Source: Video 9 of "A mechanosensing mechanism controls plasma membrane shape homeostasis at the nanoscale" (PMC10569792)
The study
The authors stretch cultured fibroblasts on an elastic PDMS membrane, release the stretch (which compresses the cells), and film the plasma membrane and selected proteins by live fluorescence microscopy. One protein of interest is IRSp53, an I-BAR protein that binds curved membranes and interacts with actin regulators.

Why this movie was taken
It belongs to a series comparing IRSp53 mutants, each affecting one domain. The cell is an IRSp53-null mouse embryonic fibroblast in which untagged IRSp53 was restored (IRSp53-/-R), overexpressing EGFP-IRSp53-W413G, whose mutation prevents correct folding of the SH3 domain. Rows: mCherry-membrane (plasma membrane marker; label mCh-memb), EGFP-IRSp53-W413G (label W413G-SH3-GFP), and merge (membrane magenta, mutant green). Single channels are grey. Left, whole cell; right, magnification of the red box. The cell is filmed relaxed, during 3 min of 5% equibiaxial stretch, and for 3 min after release; images every 3 s. The printed clock runs 00:00 to 09:00 min. No scale bar is given.

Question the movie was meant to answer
Do the membrane marker and the mutant protein change in distribution across rest, stretch and release, and if so, where, when, and how do the two channels compare in time?

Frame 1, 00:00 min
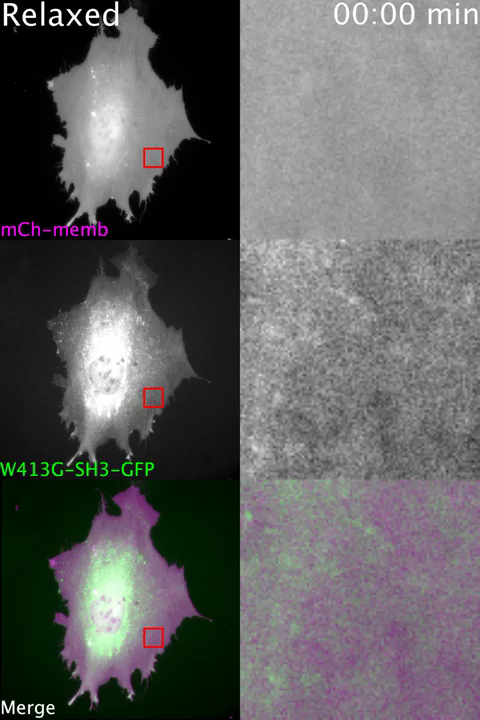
This fibroblast is spread and adherent, and its plasma membrane is at rest over a cortical actin network. Membrane area must track cell area. Stretch draws on slack membrane or adds new membrane, and releasing the stretch then leaves an excess. In other mouse fibroblasts, that excess collected passively in reservoirs 0.5–1 µm across on both the dorsal and ventral surfaces, which the cell resorbed within about 2 min with help from actin [PMC4490354]. IRSp53 could link the two: its I-BAR domain prefers membrane that bulges away from the cytoplasm, while its SH3 domain recruits actin regulators such as WAVE2, VASP and Eps8 [PMC4634128]. With the SH3 fold broken, the mutant should keep its I-BAR domain, so the movie can ask whether it still reaches deformed membrane. Untagged IRSp53 is also present, so normal resorption would not prove that the mutant itself works.

At rest, the membrane marker is nearly even across the thin lamella, and the magnified patch shows no distinct buds, so any folds there are too small or too few to resolve. The marker is brighter around the nucleus, probably because the cell is thicker there and some marker sits on internal membranes. The mutant is concentrated around the nucleus, with scattered puncta and a few faint short streaks on the side-tip flank, and is faint in the lamella. Its patch is only grainy and slightly mottled, with no clear membrane-matched clusters: this is the baseline.

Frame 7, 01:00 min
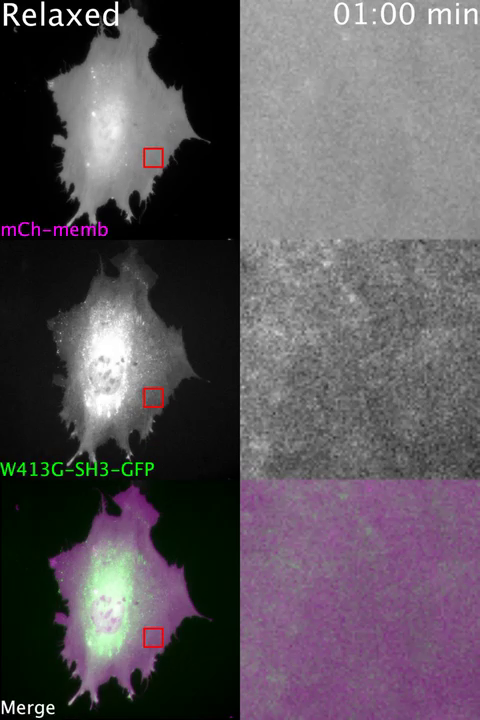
The unstretched cell holds a steady state. Over one minute, its outline, retraction fibres and edge spikes stay in place, and the membrane marker remains even across the magnified lamella, with no resolvable buds. Whatever small-scale endocytosis, exocytosis or cortical actin turnover is going on probably balances out, so resting activity alone does not produce visible membrane deformations here.

The mutant also keeps its distribution, dense around the nucleus and sparse in the lamella. Within the patch its faint mottling shifts slightly, while one weak spot appears to persist; neither has a counterpart in the membrane channel, so this is not recruitment to curved membrane. The mutant signal in the patch has become weaker, but the empty area outside the cell dims by almost the same amount, so the fall is mainly a background change and reports neither loss of protein from the membrane nor much EGFP bleaching. Any later enrichment should therefore be judged by local contrast against this drifting baseline.

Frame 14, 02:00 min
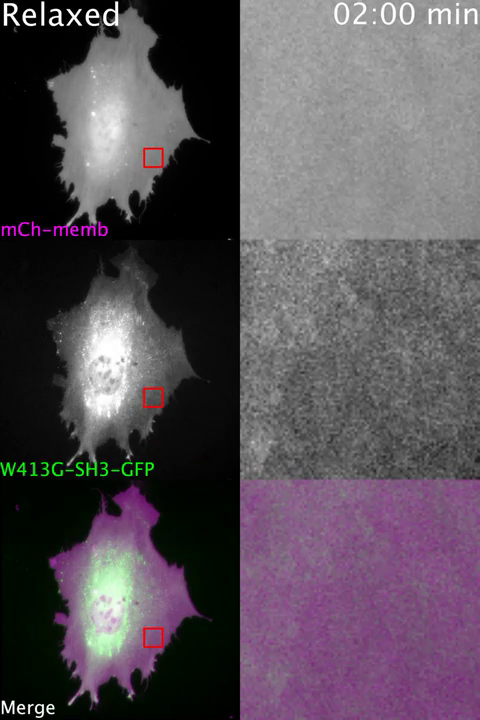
The fibroblast is still at its resting steady state, two minutes in and before any stretch. Its outline and retraction fibres hold, so adhesion and contractile tension appear balanced, and the membrane marker stays even across the magnified lamella with no resolvable buds.

The mutant remains concentrated around the nucleus and sparse in the lamella. The weak spot that earlier seemed to persist has now faded into the mottling, while a diffuse brighter area on the nucleus-facing edge of the patch remains. Neither is matched by the membrane marker, so they more likely reflect uneven cytosolic or cortical protein, or slightly thicker cytoplasm, than I-BAR binding to a membrane fold. The mutant's signal in the patch has dimmed slightly again, and the background outside the cell has dropped nearly as much, so the protein itself has probably not changed.

This rest does not test whether the mutant can bind curved membrane, because no resolvable deformation has been available to it.

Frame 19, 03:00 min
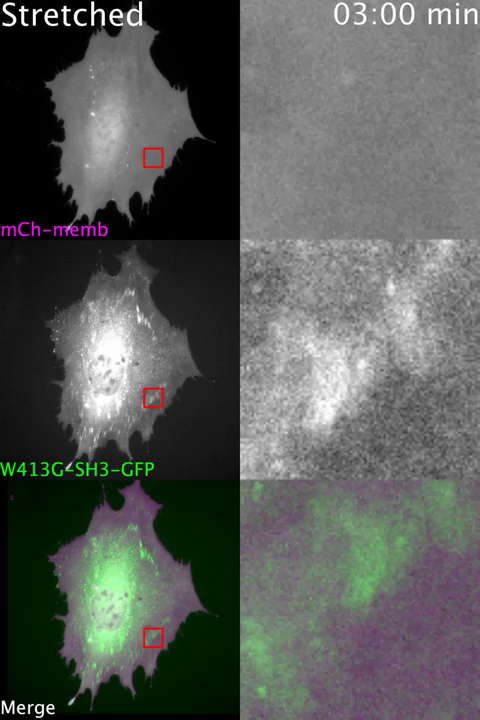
The substrate has now stretched the fibroblast: its footprint is about 6% larger and its side tip reaches further out. A 5% equibiaxial strain adds about 10% to the substrate area, so the cell follows most but perhaps not all of it; the plasma membrane probably supplies the extra by flattening small folds. The membrane marker stays even in the magnified lamella, with only one faint spot and no field of buds. Its dimming looks greater than dilution alone would explain, so a focus or exposure change probably contributes.

The mutant now shows local patches in the magnified lamella and sharp elongated streaks elsewhere toward the cell edges, without matching membrane structures. Their shape suggests focal adhesions or stress-fibre ends. A few on the side-tip flank were already faintly visible at rest and are now longer and brighter, while those toward the end of the cell nearest the retraction fibres are newly visible. The mutant may be recruited there under tension, but a focus shift toward the ventral surface could equally have revealed existing structures, and the brighter background outside the cell shows imaging conditions changed too. The merge is offset from the single channels here, so overlap cannot be read from it. This is not evidence of I-BAR binding to buds, since release has yet to come.

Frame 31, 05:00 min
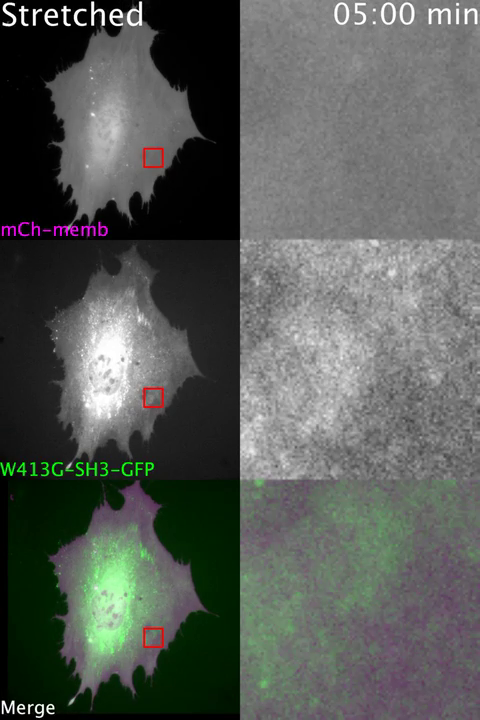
The stretched fibroblast is holding its new shape: its outline, side tip and retraction fibres stay put for two minutes, so its adhesions are carrying the load without visible slippage. The membrane marker remains even across the magnified lamella, and its one faint spot, still there at 04:00, has nearly gone. The membrane has therefore accommodated the added area without resolvable folds.

The mutant changes more. Its lamellar patches lose contrast by 04:00 and are only a diffuse haze by 05:00, while the adhesion-like streaks weaken too, with a few surviving on the side-tip flank of the cell. Since the edges do not retract, wholesale adhesion disassembly is unlikely. The mutant's overall brightness does not fall over these two minutes, so bleaching does not explain the loss, and the cell edge and the dark inclusions over the nucleus stay about as sharp. The mutant may therefore have bound these ventral structures briefly under tension and then dispersed, although a small focus drift off the ventral surface cannot be excluded. Nothing in the membrane channel parallels the loss, so it does not report I-BAR binding to curved membrane. The patch should be close to even when the stretch is released.

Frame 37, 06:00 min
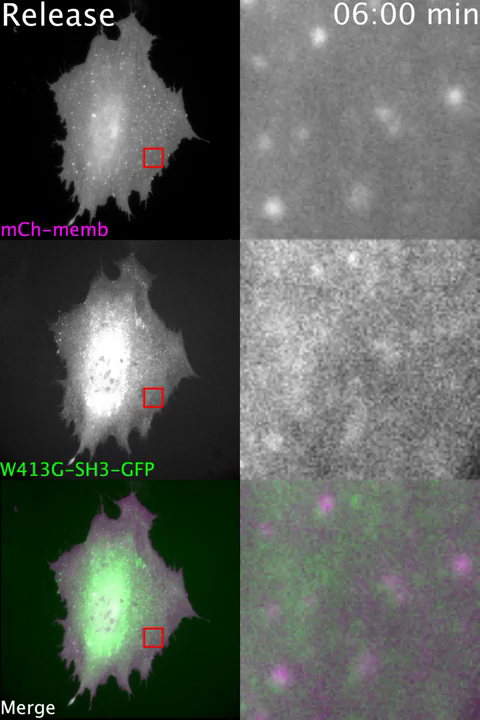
Releasing the stretch has left the fibroblast with more plasma membrane than its smaller footprint needs, and the cell now stores the excess in discrete deformations. The footprint has shrunk by about 10%, back to roughly its resting outline, and the membrane marker, even at 05:00, shows bright spots across much of the lamella, about eight in the magnified patch. They are probably the reservoirs known from other fibroblasts, which form passively on both cell surfaces [PMC4490354]; I call them buds, although this view cannot show which way they bulge. Appearing together over such a wide area fits passive buckling under compression better than local trafficking.

The mutant responds at once, but weakly. In the patch, faint spots lie near three or four of the membrane spots, and one of the clearest mutant spots has no matching membrane deformation. Averaged over about 120 new lamellar buds, mutant signal goes from nothing under stretch to about 4% above its surroundings in this first image, against about 8% for the membrane marker. So the mutant is present at the buds as they appear, either through limited I-BAR binding or simply as the extra membrane and cytoplasm within a bud. No strong recruitment accompanies bud formation; later enrichment remains possible.

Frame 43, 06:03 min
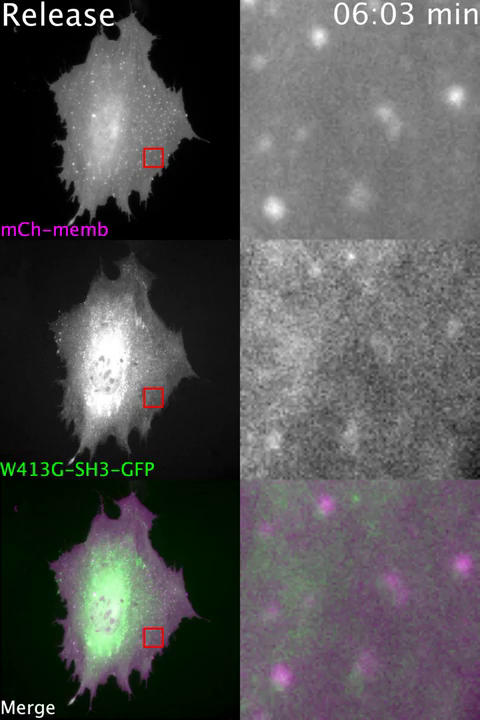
The fibroblast keeps the excess membrane in the same buds it had three seconds earlier: their positions barely change and the cell outline holds, while the brightest gain 10–25% in contrast. The set of buds was therefore essentially complete by the first image after release, though each may still be rounding up or coming into focus, and active resorption has not yet visibly begun.

The mutant's weak signal now corresponds better to the buds. A faint spot has appeared beside the bright bud on the side-tip side of the patch, which lacked a clear partner at 06:00, and an elongated smear near another bud has become more compact. Five buds now have a faint mutant counterpart, most displaced slightly in the same direction, which suggests a small registration shift between channels. This could be early I-BAR binding, which would not need the SH3 domain, or cytoplasm filling the buds. The surrounding mutant haze has also dropped, but so has the background outside the cell, so the haze itself says nothing about redistribution; it only makes existing spots clearer. The sharpest mutant spot still has no membrane partner, so strong recruitment remains unsupported.

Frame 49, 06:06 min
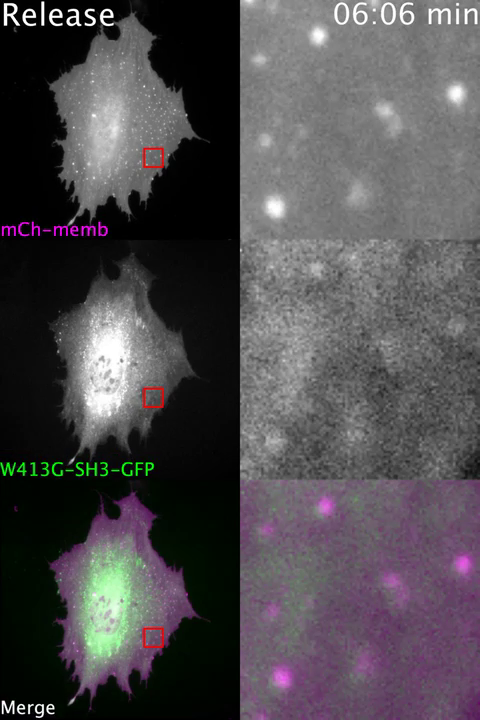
The fibroblast is still storing its excess membrane: the buds stay in place six seconds after the first image following release, and the brightest look more compact and stand out about 40–55% more from the lamella than at 06:00. That could be membrane rounding up into tighter buds, but sharper focus would look the same. Only the faintest bud, on the nucleus-facing side of the patch, weakens while the others brighten. It may be flattening, although one weak spot does not show that resorption has begun.

The mutant does not clearly follow this gain in contrast. Its signals near five buds persist but look softer, including those beside the paired bud and the side-tip bud, so there is no progressive accumulation. Its sharpest spot, which had no membrane partner, dims but is still present, so it is a flickering punctum and not a bud-bound pool. Weak I-BAR binding or cytoplasm inside the buds could still explain the remaining signal, so the tighter correspondence at 06:03 should not be read as the start of recruitment.

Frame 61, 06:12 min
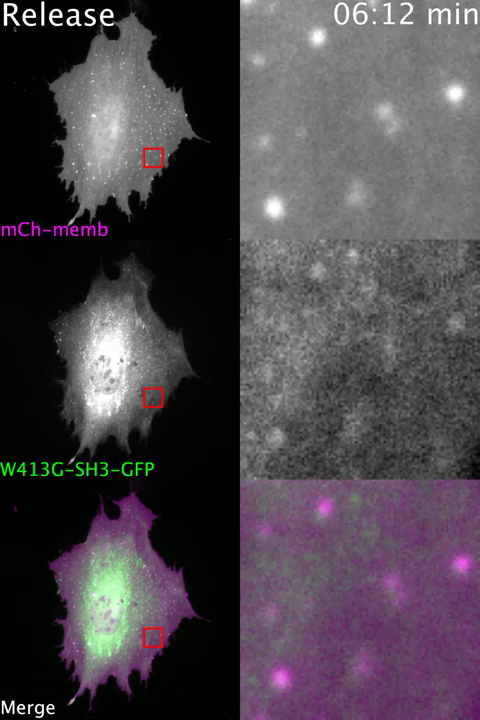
The fibroblast still holds most of its excess membrane in the same buds, but the smaller stores may be starting to shrink. The brightest buds barely change between 06:06 and 06:12, while two weak ones toward the nucleus fade slightly and the paired bud dims a little. Small buds hold less membrane and should flatten first. The losses are slight, though, so focus or noise could explain them, and any resorption is slow on this scale.

The mutant does not accumulate as the buds age. Its faint spots remain near the same five buds; the one beside the large bud farthest from the side tip brightens at 06:09 but falls back by 06:12. The nearly constant offset supports a registration shift, so these are probably true partners, although weak I-BAR binding and cytoplasm within the buds remain indistinguishable. The mutant haze drops, but the background outside the cell drops with it. The partnerless punctum, dimmest at 06:09, sharpens again at the same site, so it is a lasting structure that flickers, and not all the mutant's puncta mark resolvable buds.

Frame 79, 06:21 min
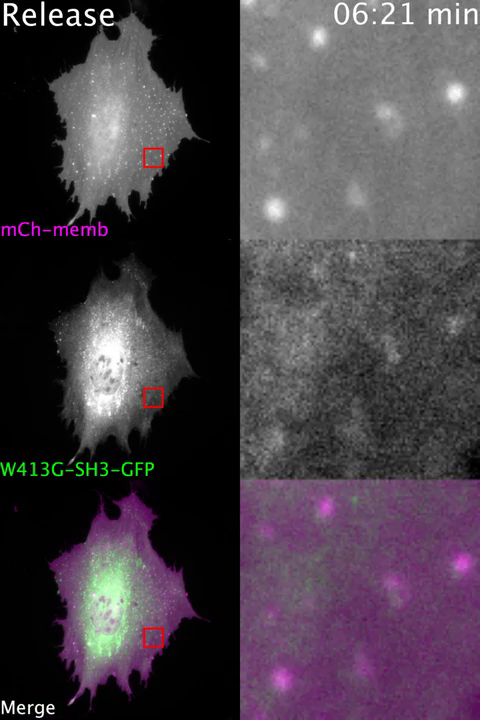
The fibroblast still stores excess membrane in the same buds, but these stores now seem to be slowly losing material. The membrane marker holds fairly steady to 06:18. By 06:21 the brightest buds are a little dimmer and softer, the paired bud has blurred into one fainter spot, and the small nucleus-facing buds are weaker. Slow flattening back into the lamella would do this, although a slight focus drift at 06:21 could produce the same softening. No bud of appreciable size has disappeared.

The mutant does not respond uniformly. Its signal at the paired bud becomes clearer by 06:18 and persists as a small elongated patch at 06:21, while the membrane there dims. Cytoplasm filling a shrinking bud should fade with it, so this slightly favours local binding, probably through the I-BAR domain. But the signal is close to noise, and mutant spots at two other buds brighten or hold, then weaken by 06:21. Averaged over the lamella, mutant signal is present at the buds but does not rise, so there is no general build-up.

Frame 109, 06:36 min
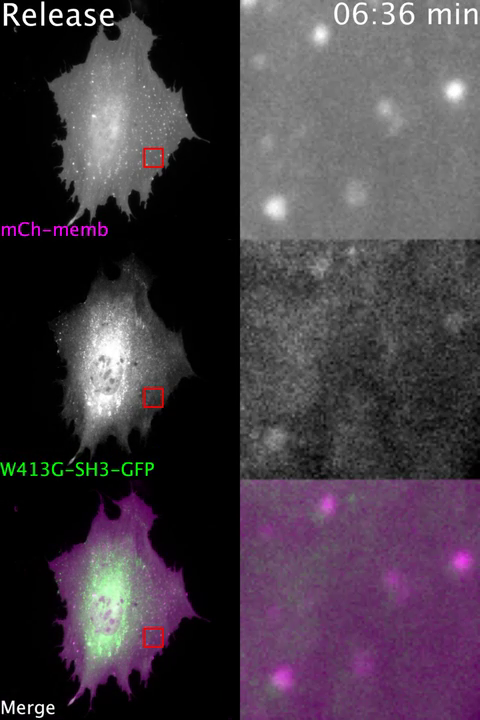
The fibroblast keeps its largest membrane stores while the smaller ones slowly empty. Thirty-six seconds after the first post-release image, the three brightest buds are compact and almost unchanged, whereas the small nucleus-facing buds are fainter and the paired bud, though dimmer, is again resolved as two lobes. The blurring at 06:21 was therefore probably partly focus, not flattening. The selective fading of weak buds fits slow resorption, in which small stores run out first.

The mutant signal now follows bud size more closely. The patch at the paired bud softens by 06:24 and is nearly lost by 06:30–06:33, so it was transient or noise and no longer supports the local binding suggested at 06:21. Faint mutant spots remain beside the three largest buds. The one at the side-tip bud has climbed by nearly half since 06:06 while the membrane there stayed level, and is clearest at 06:24–06:33, but it falls back by 06:36. That slow rise hints at some local binding at one bud; elsewhere the signal fits cytoplasm or membrane-associated protein in proportion to bud size. No bud shows sustained recruitment.

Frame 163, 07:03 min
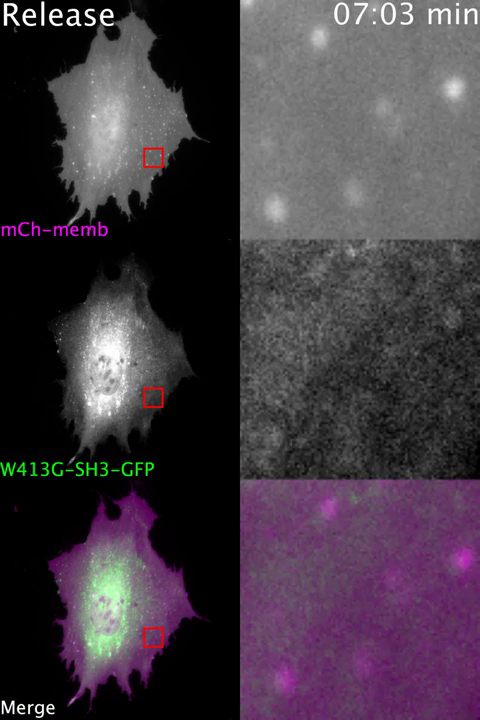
The fibroblast's large buds now fade along with the small ones. About a minute after release, the three largest are still in place but clearly dimmer than at 06:36, while the surrounding lamella changes little. Most of this loss falls between 06:51 and 07:00, when all three lose about a third of their contrast together. So synchronous a step, with both channels softening slightly at the same time, is probably partly focus; the rest fits slow drainage of membrane. The paired bud is now a faint smear, and the small nucleus-facing buds have almost merged into the lamella. Because the buds fade where they stand, without moving or splitting, gradual flattening into the surrounding membrane is more likely than pinching off. Actin may drive this, but it is not labelled.

The mutant does not build up as the buds shrink. Its weak spots beside the three largest buds flicker, then become more diffuse by 07:03, which fits signal scaling with bud contents. Small puncta at the patch edge have no matching bud. Resorption is therefore proceeding without visible mutant build-up, although the untagged IRSp53 could be supporting it.

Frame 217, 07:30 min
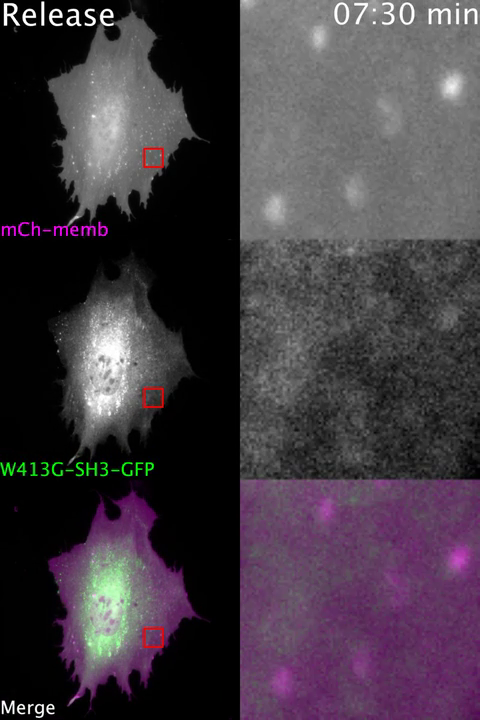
The fibroblast's membrane recovery slows here: the three largest buds persist, the side-tip bud even regaining a little contrast, though the one farthest from the side tip softens slightly by 07:30. The paired bud remains a faint, connected smear, and the weakest nucleus-facing spot fades into the lamella. Small stores therefore still seem to empty before large ones. The large-bud loss reported at 07:03 did not continue at that pace, so resorption is probably gradual or uneven, and focus exaggerated that step. The footprint has regained only about 2% since release, mostly where a corner away from the side tip has crept back out, so spreading is at most a minor sink for the excess.

The mutant is now clearest at the side-tip bud, the brightest membrane store, where a weak spot persists from 07:06 to 07:30. Its signals at the other two large buds come and go and are almost lost by 07:30, while the broader nucleus-facing haze has no membrane match. The persistent spot could be modest I-BAR binding, or cytoplasm and membrane in a large bud; one bud does not show general recruitment.

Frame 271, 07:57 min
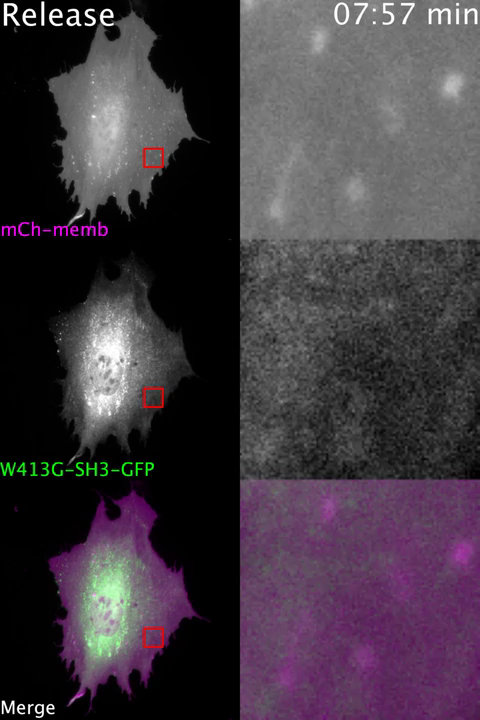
The fibroblast is now reshaping one of its membrane stores: the large bud farthest from the side tip gains a short extension by 07:42, and by 07:57 it is dimmer and has a thin tail about three bud-widths long. The membrane marker in the tail probably comes partly from the bud, through membrane pulled out by actin or a motor, but a tubular carrier or small ruffle arriving there could look similar. Flattening in place, proposed at 07:03, therefore does not describe every bud. The others stay put; the side-tip bud, steady until 07:36, has lost about a third of its contrast, and the paired bud remains a smear.

The mutant does not visibly coat the new tail, so no I-BAR recruitment accompanies its extension. Its side-tip spot holds to 07:36 and is hardly detectable by 07:54, falling faster than the membrane of that bud, which is still the brightest; this argues against stable binding. A spot near the third large bud is clearest from 07:42 to 07:51, then weaker, while another punctum has no membrane partner.

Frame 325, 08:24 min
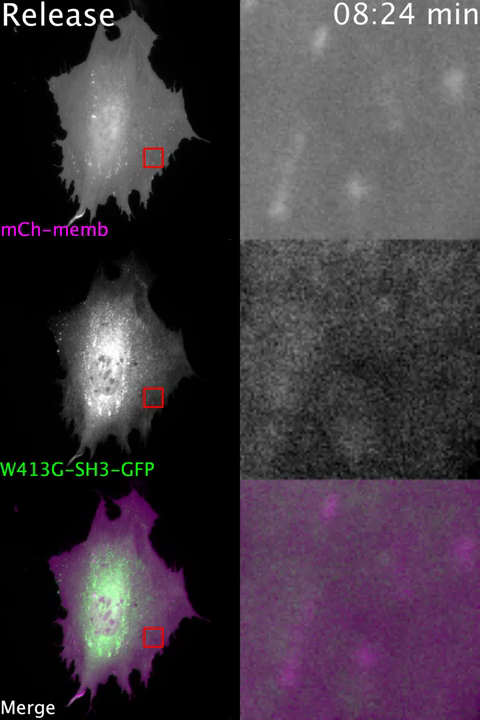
The fibroblast holds one membrane store as a tubule while its brightest round bud empties. The tail on the bud farthest from the side tip stays attached throughout. It lengthens by about a fifth until 08:12, carries a brighter swelling at its far end from about 08:00, and has shortened slightly again by 08:24. A structure attached for more than 40 s makes a passing carrier less likely; membrane held by cortical actin or a motor is plausible, but neither is labelled. Meanwhile the side-tip bud dims steadily by nearly half, and the paired bud's smear fades further. The third large bud hardly changes, so resorption remains uneven.

The mutant keeps only a weak spot at that third large bud. It also forms a diffuse patch, broader than the membrane deformation, beside a different, dimmer bud lying between the tailed bud and the cell edge. That suggests locally richer cytoplasm or cortex, not a curvature-bound coat. No mutant line follows the tubule, and another faint punctum recurs without a clear bud, so late recruitment remains unsupported.

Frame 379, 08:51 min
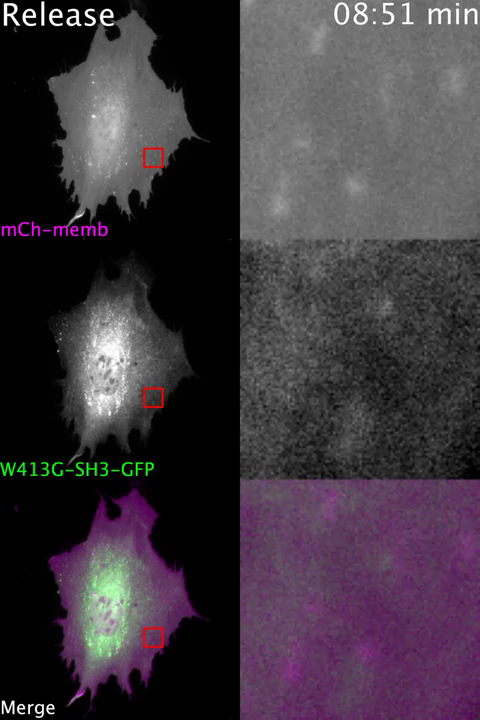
The fibroblast has lost the middle of its membrane tubule. That stretch thins from about 08:27 and has reached the level of the lamella by 08:36; a short stub stays on the bud farthest from the side tip, with a separate spot where the far swelling was. The tubule may have broken, or most of it may have drained or flattened into the lamella. A still-connected neck too thin to resolve cannot be excluded. Meanwhile the side-tip bud dims further and the third large bud loses about a quarter of its contrast, so nearly three minutes after release the cell has recovered much of its excess membrane but not all.

The mutant does not mark the breaking tubule. Its recurrent punctum, near the remains of the paired bud, dims and is clear again at 08:51, which is flicker, not accumulation. A weak spot at the third large bud also brightens at 08:36 and again at 08:51, with low values between, while the membrane there only fades. The diffuse patch by the dimmer bud beside the tailed one persists and remains broader than the bud, so locally richer cytoplasm or cortex is still more likely there than a curvature-bound coat.

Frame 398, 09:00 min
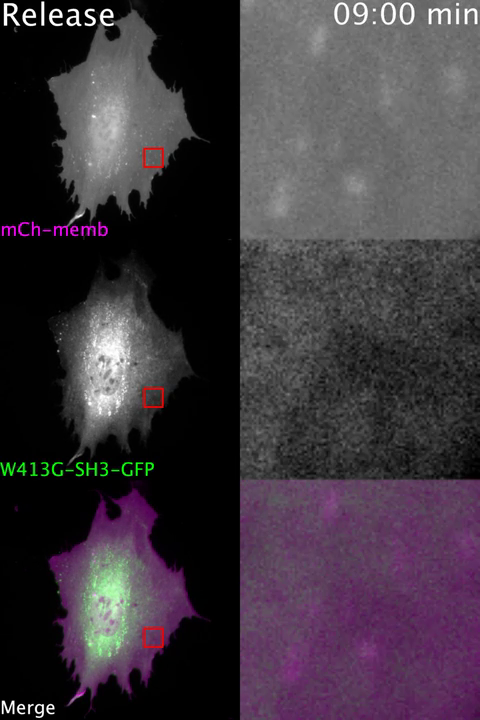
The fibroblast ends the movie with its membrane recovery incomplete. Three minutes after release it still holds excess membrane in a few dim buds, and these change little over the last nine seconds. The stub on the bud farthest from the side tip persists, and so does the separate spot left by the tubule, which keeps its contrast. That remnant is therefore a lasting membrane structure, perhaps a small bud or a vesicle, and is not visibly flattening.

The mutant loses most of its last local signals. The diffuse patch by the dimmer bud beside the tailed one holds to 08:54 but has mostly dispersed by 08:57, and the punctum near the paired bud and the spot at the third large bud fade too. Since the dimmer bud itself remains, its persistence does not depend on local mutant enrichment, and the patch looks more like mobile cytoplasm or cortex than a stable I-BAR coat, although noise and focus limit this.

Over the whole release, the membrane deformed at once and recovered slowly. The mutant appeared weakly at the buds from the first image and declined gradually, without sustained build-up. This does not by itself show that recruitment needs the SH3 domain, and untagged IRSp53 may support the recovery.

